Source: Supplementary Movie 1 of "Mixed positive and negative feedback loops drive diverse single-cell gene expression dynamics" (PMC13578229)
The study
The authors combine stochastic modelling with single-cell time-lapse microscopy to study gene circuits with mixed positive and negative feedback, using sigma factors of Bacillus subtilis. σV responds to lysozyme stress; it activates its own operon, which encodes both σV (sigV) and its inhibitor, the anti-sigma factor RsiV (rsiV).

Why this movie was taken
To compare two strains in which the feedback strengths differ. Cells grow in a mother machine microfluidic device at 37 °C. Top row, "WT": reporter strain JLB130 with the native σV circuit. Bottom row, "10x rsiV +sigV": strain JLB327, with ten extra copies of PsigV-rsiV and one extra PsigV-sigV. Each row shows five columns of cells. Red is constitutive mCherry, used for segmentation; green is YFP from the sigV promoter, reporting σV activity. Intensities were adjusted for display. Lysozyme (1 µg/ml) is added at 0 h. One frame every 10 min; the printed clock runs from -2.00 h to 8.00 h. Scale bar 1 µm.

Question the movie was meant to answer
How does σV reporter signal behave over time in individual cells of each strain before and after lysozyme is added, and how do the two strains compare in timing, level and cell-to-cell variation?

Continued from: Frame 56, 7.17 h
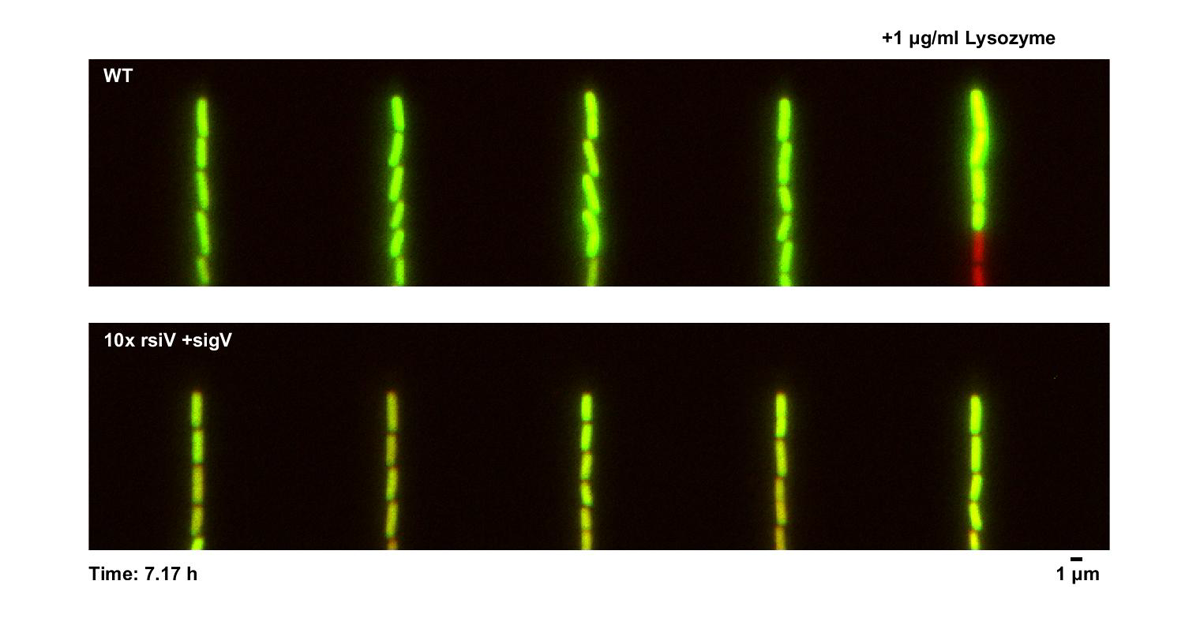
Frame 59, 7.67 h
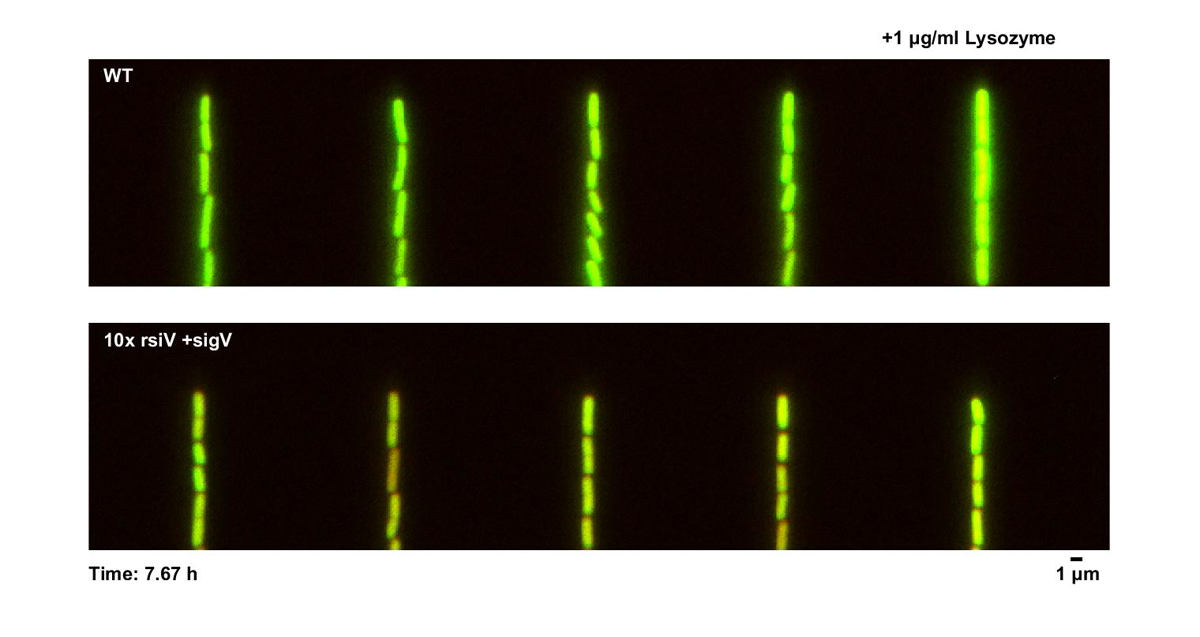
The wild-type cells in view are now all on, but the last dark ones never switched. In the fifth column the active family lengthens by about a quarter between 7.17 and 7.5 h, consistent with the earlier one-hour doubling estimate, and by 7.67 h has pushed its dark relatives out of view; they still show no PsigV-YFP when last seen at 7.5 h. The uniformity therefore partly reflects which lineage holds the closed end, not complete induction. This late family is also the brightest wild-type one, judged by its much stronger glow around the cells, so a long wait does not mean a weak response. σV may be overshooting before RsiV restrains it, though display saturation hides its true peak.

Modified cells all stay on, mostly at lower levels, except that the fifth column is about as bright as ordinary wild-type lineages. In the first column, a previously dim interior cell brightens modestly, while an interior cell in the second dims as it elongates. In the fourth, the mother divides into two bright daughters, which explains much of the brightening near the closed end. Single-cell σV output probably still fluctuates under strong RsiV feedback.

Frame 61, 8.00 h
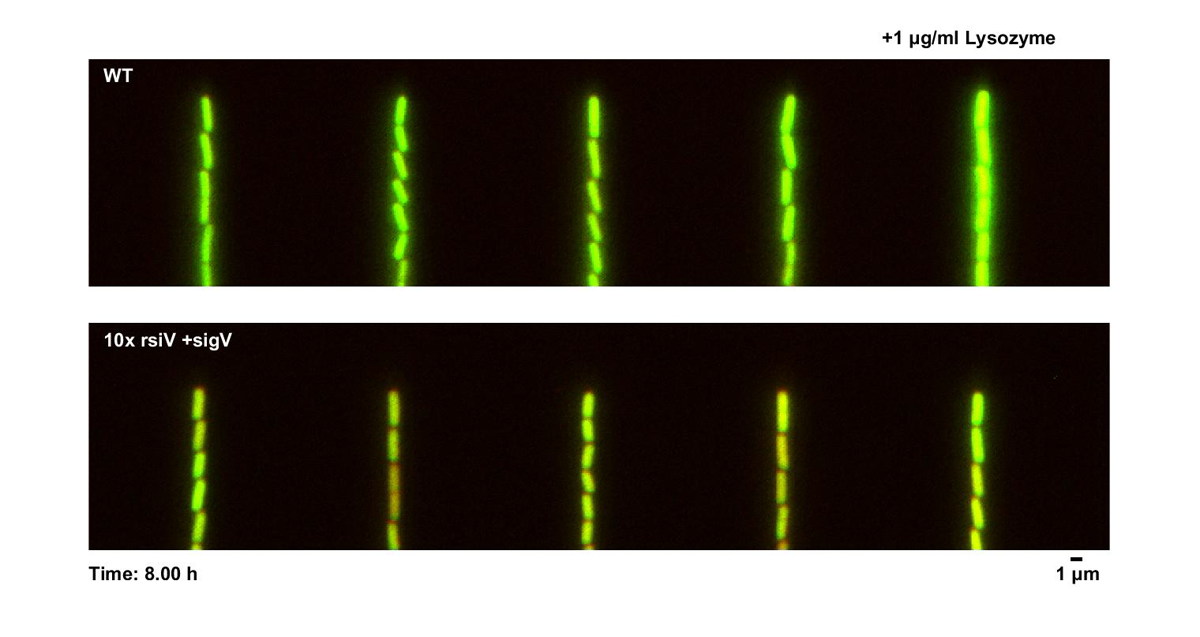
Both strains end the movie still on and still dividing, with no new ignition and no shut-off. In the second wild-type column, elongated cells divide into shorter daughters that stay strongly PsigV-YFP-positive, and the late-igniting fifth family remains the brightest. In the modified strain, the second column's closed-end cells brighten modestly while the long interior cell stays dim. In the fourth, the two apparent daughters of the mother already differ, the outer one dimming within 20 minutes, so inherited similarity can be brief.

Over eight hours, wild-type lineages switched on anywhere from about 0.7 to 4.7 h, with some cells dark until they left view, then mostly held or slowly climbed to a high state. All modified columns were rising by 0.17 h and clearly on by 0.33 h. By the end most sit below wild type, but the fifth overlaps it. The extra sigV probably eases ignition while stronger RsiV feedback limits output. The modified strain thus gains synchrony in timing, but not uniform levels; display saturation, heaviest in wild type, prevents comparing level variation fairly.

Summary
ΣV is held inactive by RsiV until lysozyme binds RsiV and triggers its cleavage, as known from other work (PMC4183432). Freed σV then makes more σV and more RsiV. From -2 h to 0 h both strains proliferated without a σV response; wild type showed no PsigV-YFP, while 10x rsiV +sigV cells carried a very faint, uneven basal signal. In these modified cells YFP was rising in all five columns by 0.17 h and plain by 0.33 h. Some lineages peaked between about 1 and 2 h and partly declined, and all then stayed on at drifting, mostly intermediate levels. Wild-type cells switched on separately, from about 0.7 h to about 4.7 h in the last mother lineage, which took only half an hour to become very bright. Daughters usually kept their parent's state, on or off, but probable sisters sometimes diverged. Some dark cells divided repeatedly and left view by 7.5 h without switching on, so the all-on wild-type columns at 8 h partly reflect displacement. Wild type therefore behaves like a slow, chance-triggered switch. The extra copies, probably mainly sigV, seem to prime cells with σV-RsiV complexes so they start quickly, while stronger RsiV feedback limits output.

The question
The movie answers the question partly. Timing is clear for these lineages: neither strain responds before lysozyme. By 0.33 h all modified columns are on; at 1.83 h wild type still mixes bright, weak and dark cells, and dark cells remain at 5.67 and 6.83 h. Modified cells thus start earlier and more synchronously. Levels are less clear. Around 3 to 4 h, activated wild-type cells and the brighter modified columns are comparable; by 6.83 to 8.00 h most wild-type lineages are higher, but the fifth modified column overlaps them. Level variation is not settled, because adjusted, saturated display hides differences among bright cells, especially in wild type, and the two rows may be scaled differently. Five columns per strain are few, and this strain cannot separate extra rsiV from extra sigV. In other work a second sigV copy, alone or with rsiV, made activation more uniform and rsiV alone less so (PMC8287880), pointing to sigV for the synchrony.

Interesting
Dark wild-type cells kept growing for over seven hours in lysozyme, about as fast as active neighbours. At this dose σV activation may be dispensable for growth. In other work early and late responders also grew alike, and survivors of a later lethal dose had higher PsigV-YFP beforehand (PMC8287880), so the benefit may lie in preparing for worse stress. Comparing growth at this dose with a sigV deletion would test dispensability.

The last wild-type mother to ignite founded the brightest family. Judged by mCherry, she broadened by roughly a tenth before igniting and by about a fifth by 6 h, though she is also bent, which inflates width. Long waiting may allow wall damage or RsiV cleavage to build up before an overshoot; in other work some unusually wide, sick-looking cells at 4 µg/ml overshot too (PMC8287880). Confidence is low: one lineage. Unsaturated YFP and mCherry-based width, compared with waiting time across many lineages, would test it.

Modified lineages drift out of phase, and apparent daughters of one mother differed within 20 minutes at the end. This could be noisy RsiV feedback or unequal inheritance. I am moderately sure of the drift, not its cause. Autocorrelation and sister-pair analysis, with tagged RsiV and varied rsiV copy number, would distinguish them.

